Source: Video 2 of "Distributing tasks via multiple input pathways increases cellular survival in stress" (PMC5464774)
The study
The authors expose single yeast cells in a microfluidic device (ALCATRAS) to changing sorbitol levels. Sorbitol raises external osmolarity. Two input pathways, the Sln1 and Sho1 branches, both activate the kinase Hog1; the authors compare wild type with mutants that keep only one branch.

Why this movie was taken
It is part of the fitness measurements, here for a sudden step to 1 M sorbitol. Three DIC (transmitted light) panels, no fluorescent marker: left, wild type (WT); middle, ssk1Δ (Sho1 branch only); right, ste11Δ (Sln1 branch only). Cells are held between pairs of pillars that repeat across each field. The inset at top right plots sorbitol (M) against time (h), with the step between about 1 and 2 h. White arrowheads, added by the authors, mark cells scored as arrested or dead. The clock at bottom right runs from 00:00 to 07:16 (h:min); fitness assays were sampled every 5 min. No scale bar is given.

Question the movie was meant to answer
After a sudden sorbitol step, do cells of each strain survive and resume growth, and do the strains differ?

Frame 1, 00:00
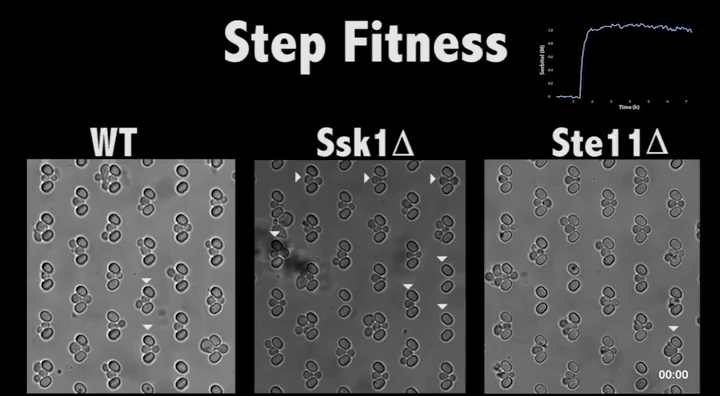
These are budding yeast growing by turgor: water drawn in by the concentrated cytoplasm presses outward on the wall, and each mother feeds that expansion into a bud. External sorbitol pulls water out, so the cell must restore its volume by accumulating glycerol. From other work, falling turgor shuts off the Sln1 phosphorelay, freeing Ssk1 to activate Ssk2/Ssk22, while the Sho1 branch signals through Ste11. Both converge on Pbs2, which activates Hog1, and Hog1 promotes glycerol synthesis and retention. Losing Ssk1 leaves only the Sho1 route and losing Ste11 only the Sln1 route, so the step to 1 M tests whether either branch alone supports recovery.

At 00:00 the plotted sorbitol is near zero and the cells are unstressed. The thick-walled paired ovals are the pillars; the yeast are the smaller, paler bodies between and beside them. In all three strains many traps hold a larger cell touching smaller ones, consistent with budding, though one still frame cannot show growth. The arrowheads are already present before the step, more in ssk1Δ (seven) than in WT (two) or ste11Δ (one). They therefore probably flag eventual fate: the marked WT cells look like their unmarked neighbours, and two of the ssk1Δ arrowheads point to traps that hold no cell yet.

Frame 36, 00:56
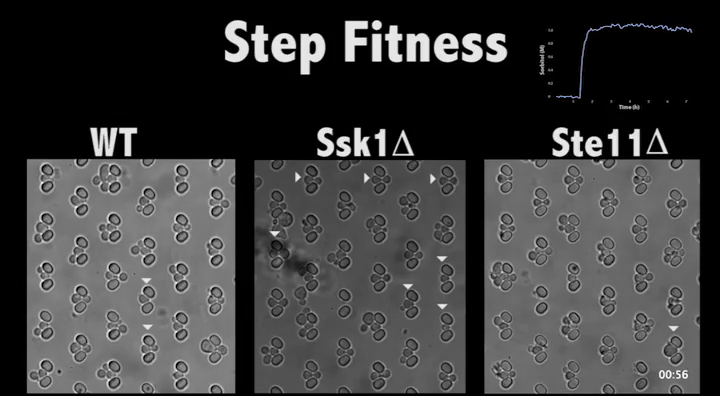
All three strains are still in unstressed growth: the clock reads 00:56, while the plotted step begins at roughly 1.3 h. Cells keep enough turgor to expand their buds, and probably use polarised secretion to add the new wall and membrane. In WT, several mothers enlarge daughters outside their traps. One mother loses a large daughter early, then has a new, growing neighbour in its place by 00:56, as expected from repeated budding. Groups in ssk1Δ and ste11Δ also enlarge or rearrange, and some mothers in both mutants release a daughter and start another, so neither deletion visibly blocks growth here. This fits Hog1 input being largely dispensable without osmotic stress.

Daughters disappear as well as grow, including cells from a large ste11Δ cluster. Flow probably carries detached daughters away, so fewer cells in a trap need not mean death. Flow also fills traps: the two empty marked ssk1Δ traps catch a cell at about 00:12 and 00:52, so both cells are in place before the step.

The upper marked WT cell enlarges its bud before the bud leaves the trap. That supports reading its arrowhead as later fate, not arrest already present. The marked ste11Δ cell differs: it is large and carries no visibly growing bud, so it may already have stopped dividing.

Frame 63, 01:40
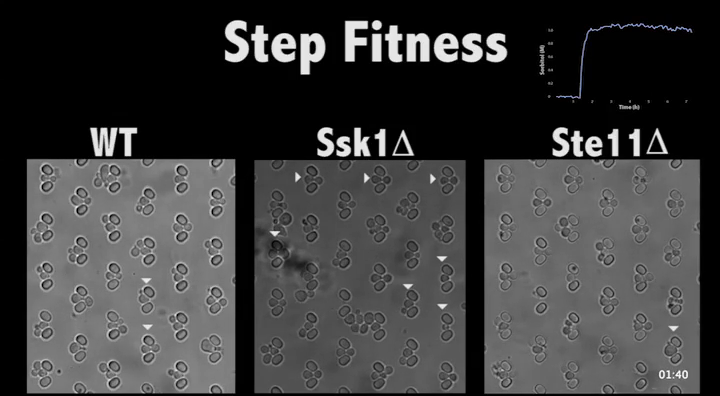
The sorbitol step arrives in this interval: the plot turns up at about 01:20 and is close to 1 M by 01:40, so water should now be leaving the cells in all three strains. One large rounded ssk1Δ cell lodged beside the upper-left traps shows this directly, losing roughly a tenth of its diameter between 01:12 and 01:40, and the large marked ste11Δ cell also looks smaller. Ordinary trapped cells change too little to measure. Lost turgor removes the force for bud expansion, and most buds gain little size just after 01:20. In the same study's Hog1-GFP movie of a 1 M step, Hog1 gathers in nuclei within minutes in all three strains and has largely dispersed about half an hour later, so the stall need not be long. Cells and pillars fade together, most in ste11Δ, as denser medium would cause by reducing refractive contrast, so paleness is not evidence of death.

Daughters still leave traps in all three strains, while many mothers stay in place through the step. Late on, a cluster appears abruptly beside central ssk1Δ traps just as a chain of cells detaches from a trap to its left; flow probably carried it there, since budding could not produce it in minutes.

The marked WT and ssk1Δ cells do not yet stand out from neighbours, so strain differences must be judged by who resumes budding.

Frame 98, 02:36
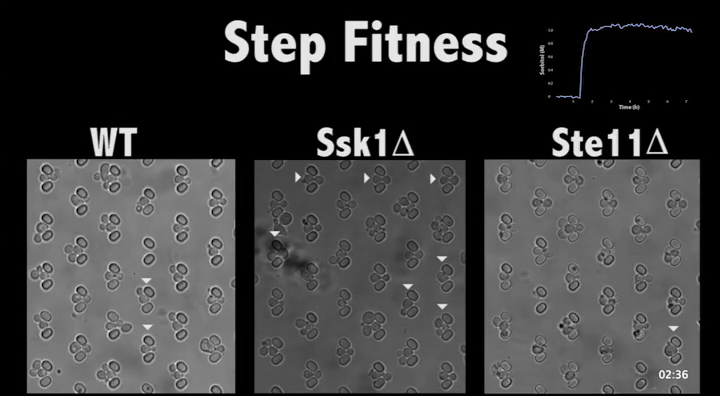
The cells recover quickly: with sorbitol steady near 1 M, most WT mothers and many mothers in both mutants are expanding buds again within this hour. In WT, new buds appear on several mothers from about 01:44 and enlarge steadily to 02:36, and others keep filling daughters begun before the step. In ste11Δ, the mother just above the marked cell grows a bud from about 01:44, and others release a daughter between about 02:12 and 02:32 and start another. Several unmarked ssk1Δ mothers do the same, losing a daughter by about 01:56 to 02:12 and enlarging a new one. Turgor has therefore probably been rebuilt, presumably by Hog1-driven glycerol, through either branch; DIC shows neither molecule. From other work, WT cells in 0.4 M NaCl regain nearly all their lost volume in 45 min [PMC3835318], which fits this pace.

Marked cells recover too. The middle of the upper marked ssk1Δ cells sheds a daughter by about 01:52 and begins another bud. The upper marked WT cell expands its bud, and the lower one releases a daughter near 02:30.

Losses continue: a WT trap empties, and the ssk1Δ cluster breaks up early, supporting its arrival by flow. Dark bodies lodging in ste11Δ traps could be debris or dying cells.

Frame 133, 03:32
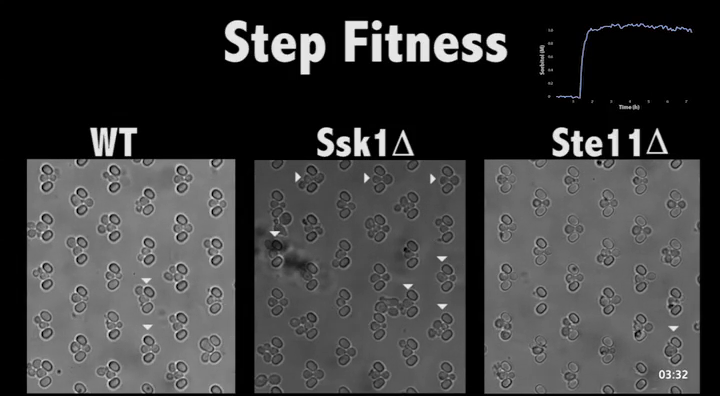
Cells of all three strains are now completing division in about 1 M sorbitol, not just restarting growth. In WT, one mother midway down the right side enlarges a bud steadily until it swings outside the trap at about 02:56 and stays there; others release a daughter and carry a new bud within minutes. In ste11Δ, the mother above the marked cell keeps expanding its bud until it leaves by about 03:20, and several neighbours are filling the next daughter. Unmarked ssk1Δ mothers also show gradual bud growth, and one near the centre releases a daughter at about 03:08 and starts another. Gradual enlargement, loss and a fresh small bud mean division rather than capture, so turgor has probably recovered through either branch.

The upper marked ssk1Δ cells grow as well. The middle one enlarges its bud without releasing it, the left one adds a second, growing bud, and the upper of the two marked right-edge cells starts a bud at about 02:45. Nothing yet shows them arrested.

Flow also reseeds traps: two empty WT traps gain cells between 02:48 and 02:56, so those arrivals are not births. Near a marked ssk1Δ trap, a chain of cells appears late, too quickly for budding alone. A dark body now occupies an unmarked ssk1Δ trap, possibly a dying cell or debris.

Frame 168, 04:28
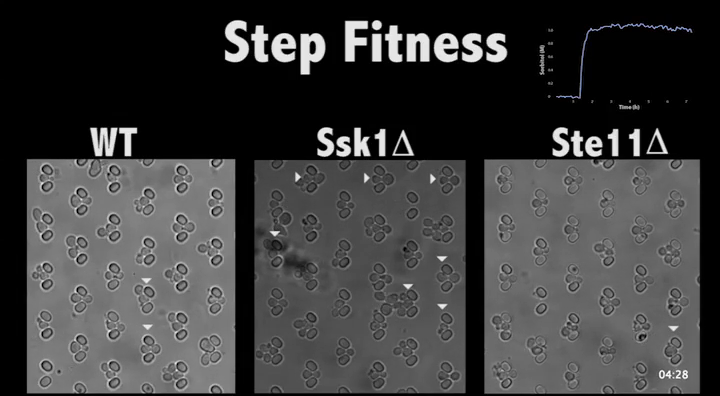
Growth and division continue in all three strains under sustained 1 M sorbitol, while some marked ssk1Δ cells begin to separate growth from division. In ste11Δ, the mother just above the marked cell has released one daughter and fills the next from about 03:40, larger by 04:28; others release daughters between about 03:40 and 04:28. The Sln1 branch alone probably drives enough Hog1-dependent glycerol accumulation for this. Unmarked ssk1Δ mothers keep pace: two release daughters at about 03:54 and enlarge new buds at once, so the Sho1 branch can also suffice.

The marked ssk1Δ cells are not static. The middle upper one keeps the bud it began before 02:00 and enlarges it further, already larger than most daughters at release, and the upper right-edge one roughly doubles the reach of its bud. Turgor and wall growth have recovered in these cells, so whatever holds them probably acts on division or separation. The lower right-edge marked cell loses its neighbours at 04:00 and stays small; that shows detachment, not death.

Flow explains the abrupt changes. A WT trap at lower left empties, a low ste11Δ cluster appears at 04:12 and has thinned by 04:20, and an upper ssk1Δ trap empties at 04:28 just as the one to its right gains several cells.

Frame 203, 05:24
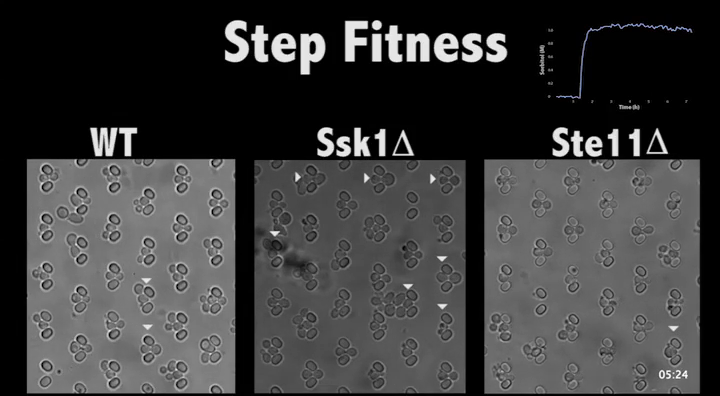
WT cells repeatedly produce and shed daughters, still at about 1 M sorbitol. Two left-central mothers enlarge groups of neighbours until about 05:04, then lose members by 05:24, and one on the right builds a ring of cells by about 04:52 that later thins. Gradual gain followed by detachment fits bud growth and division, so turgor has been rebuilt enough to sustain cycling. A pair that appears abruptly beside an upper-left trap by 05:04, as an elongated cell leaves the adjacent trap, was probably relocated by flow.

The two marked WT cells now contrast with these neighbours. They stay attached to a bud that grows slowly and is never released, nearly three hours after the lower one began, whereas unmarked mothers shed a daughter about every 70 to 120 min. This looks like a block to division or separation in cells that can still grow.

The marked ssk1Δ cells show it more strongly: the left upper cell swells a second large bud, the upper right-edge cell carries a bud approaching its own size, and the group at the right-centre marked trap enlarges together. Unmarked ssk1Δ mothers behave like WT, several releasing daughters between about 04:38 and 05:13 and rebudding. In ste11Δ, the rounded neighbour above the marked cell leaves by about 05:12 and a small bud follows, while the marked cell itself neither grows nor buds.

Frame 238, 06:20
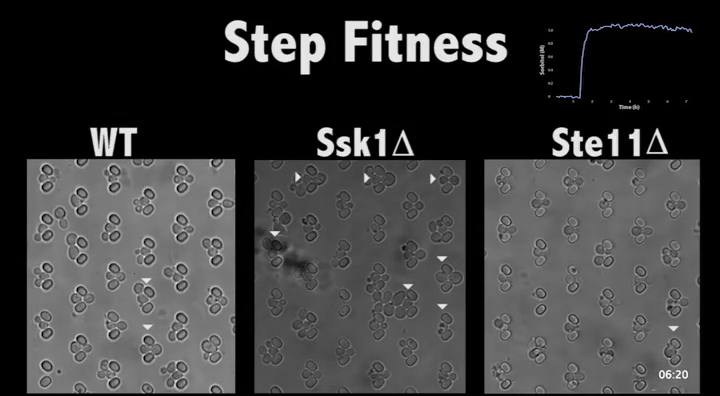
WT cells keep growing and dividing almost five hours into about 1 M sorbitol, which supports sustained turgor recovery rather than a brief rebound. The clearest case is the round cell of the loose pair between upper-left traps. Its elongated partner is last seen at 05:48 and gone by 05:52, and a small bud then enlarges steadily to 06:20. On the upper right, another mother expands a daughter until it projects well outside the trap. Hog1-driven glycerol accumulation probably maintains the pressure behind this growth. In contrast, clusters at two WT traps gain and lose several cells within minutes, which fits flow better than birth.

Unmarked ssk1Δ mothers also keep cycling: at least five, from the left side to the lower right, release a full-sized daughter between about 05:28 and 06:05 and enlarge a fresh bud in its place. Gradual growth before each loss marks these as births, so the Sho1 branch alone can sustain division.

The marked cells separate the two processes. Both marked WT cells and most marked ssk1Δ cells still enlarge their attached buds without releasing them; the middle upper ssk1Δ group also gains a neighbour abruptly at 05:36, by capture or rotation. The lower right-edge marked ssk1Δ cell is small and dark, possibly dying, and the marked ste11Δ cell stays inert. In ste11Δ, lower-left groups thin while right-side mothers continue to bud.

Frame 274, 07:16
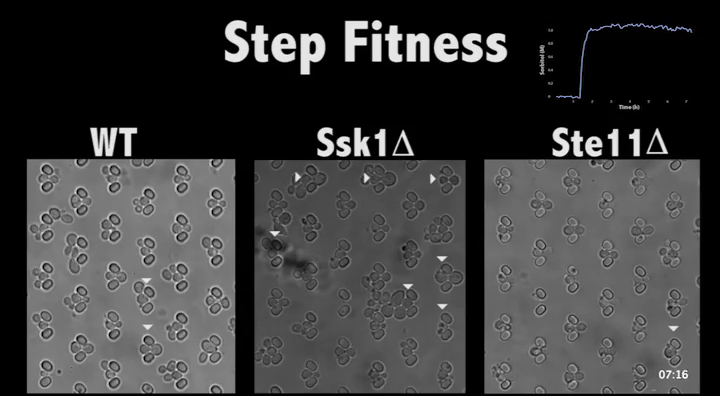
Unmarked cells of all three strains are still cycling almost six hours into about 1 M sorbitol, so their turgor recovery is lasting. The upper-right WT mother releases its projecting daughter between 06:36 and 06:48, then carries a smaller neighbour in the same place to the end, consistent with division and a new bud. The round cell of the loose pair keeps its bud attached while both pivot in the flow, showing that they have not yet separated. Unmarked ssk1Δ mothers release daughters at about 06:45 to 06:55, and ste11Δ mothers do so at about 06:45 and 06:55 while others enlarge fresh buds.

The marked cells end differently. The lower marked WT cell still holds the bud it began near 02:30, now about a third wider than the daughters its unmarked neighbours release. Most marked ssk1Δ cells end as swollen, attached groups, the largest with buds as big as or bigger than the mother. These cells regained turgor but failed to complete or resolve division. Two right-hand marked ssk1Δ cells differ: one has barely changed size for hours and the other is small and dark, so they may be dead, as may the inert marked ste11Δ cell, though DIC cannot confirm it.

Recovery is therefore widespread in every strain, with more marked failures in ssk1Δ. That suggests the Sln1 branch copes better alone with a sudden step, though one field per strain cannot measure the difference.

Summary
Budding yeast grow by turgor, so a sorbitol step that draws water out should remove the force that expands the bud. From other work, the Sln1 and Sho1 branches both activate Hog1, which raises glycerol until turgor returns. Neither Hog1 nor glycerol is visible here.

Before the step (00:00 to about 01:20), all three strains enlarged and released daughters. Sorbitol neared 1 M by 01:40; one large ssk1Δ cell visibly shrank, and bud growth paused briefly. New buds were growing in all three strains by about 01:45 to 02:10. Unmarked mothers then repeatedly filled and released daughters, roughly every 70 to 120 min, to the end at 07:16. Where daughters grow on the open side of the trap and can be followed, all ten unmarked WT, all ten unmarked ssk1Δ and at least 13 of 15 ste11Δ mothers released two or more after the step.

The marked cells mostly did not stop growing. Both in WT and most in ssk1Δ kept enlarging attached buds that were not released. One marked ssk1Δ cell stalled in size, one ended small and dark, and the marked ste11Δ cell carried no growing bud even before the step.

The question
The movie answers this largely. Cells of all three strains survive the step and resume division, starting within an hour. The strains differ in how many cells fail: the authors mark seven positions in ssk1Δ, two in WT and one in ste11Δ. This suggests that Sln1 alone supports recovery from a sudden step more reliably than Sho1 alone. The advantage may depend on the stimulus: in the companion movie of a fluctuating ramp, the authors mark seven positions in ste11Δ, one in WT and none in ssk1Δ.

The contrast rests on the authors' scoring. DIC does not separate arrest from death, and one field per strain, with cells arriving and leaving, cannot give a survival rate.

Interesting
1. Many marked cells enlarge without releasing daughters. The lower WT cell and the middle upper ssk1Δ cell each divided once after the step, then held the next bud for about five hours until it was about a third wider than a normal daughter at release. Volume recovery is uncoupled from division or separation. Confidence is high for the growth, low for the cause; a bud-neck marker and a nuclear marker would show which step is blocked.

2. In ssk1Δ the outcome looks all-or-none: unmarked mothers cycle almost as fast as WT while marked ones swell. Cells with only the Sho1 branch may vary in how fast or how strongly Hog1 responds, or in their cell-cycle stage at the step. Confidence is moderate. Following Hog1-GFP and a cell-cycle marker in the same cells through the step would test it.

3. Dark, granular bodies sit in several ste11Δ traps already at 00:00. They could be dead cells or debris, implying losses unrelated to the step. Confidence in their identity is low. Propidium iodide staining, with a no-sorbitol control, would separate background death from stress-induced death.

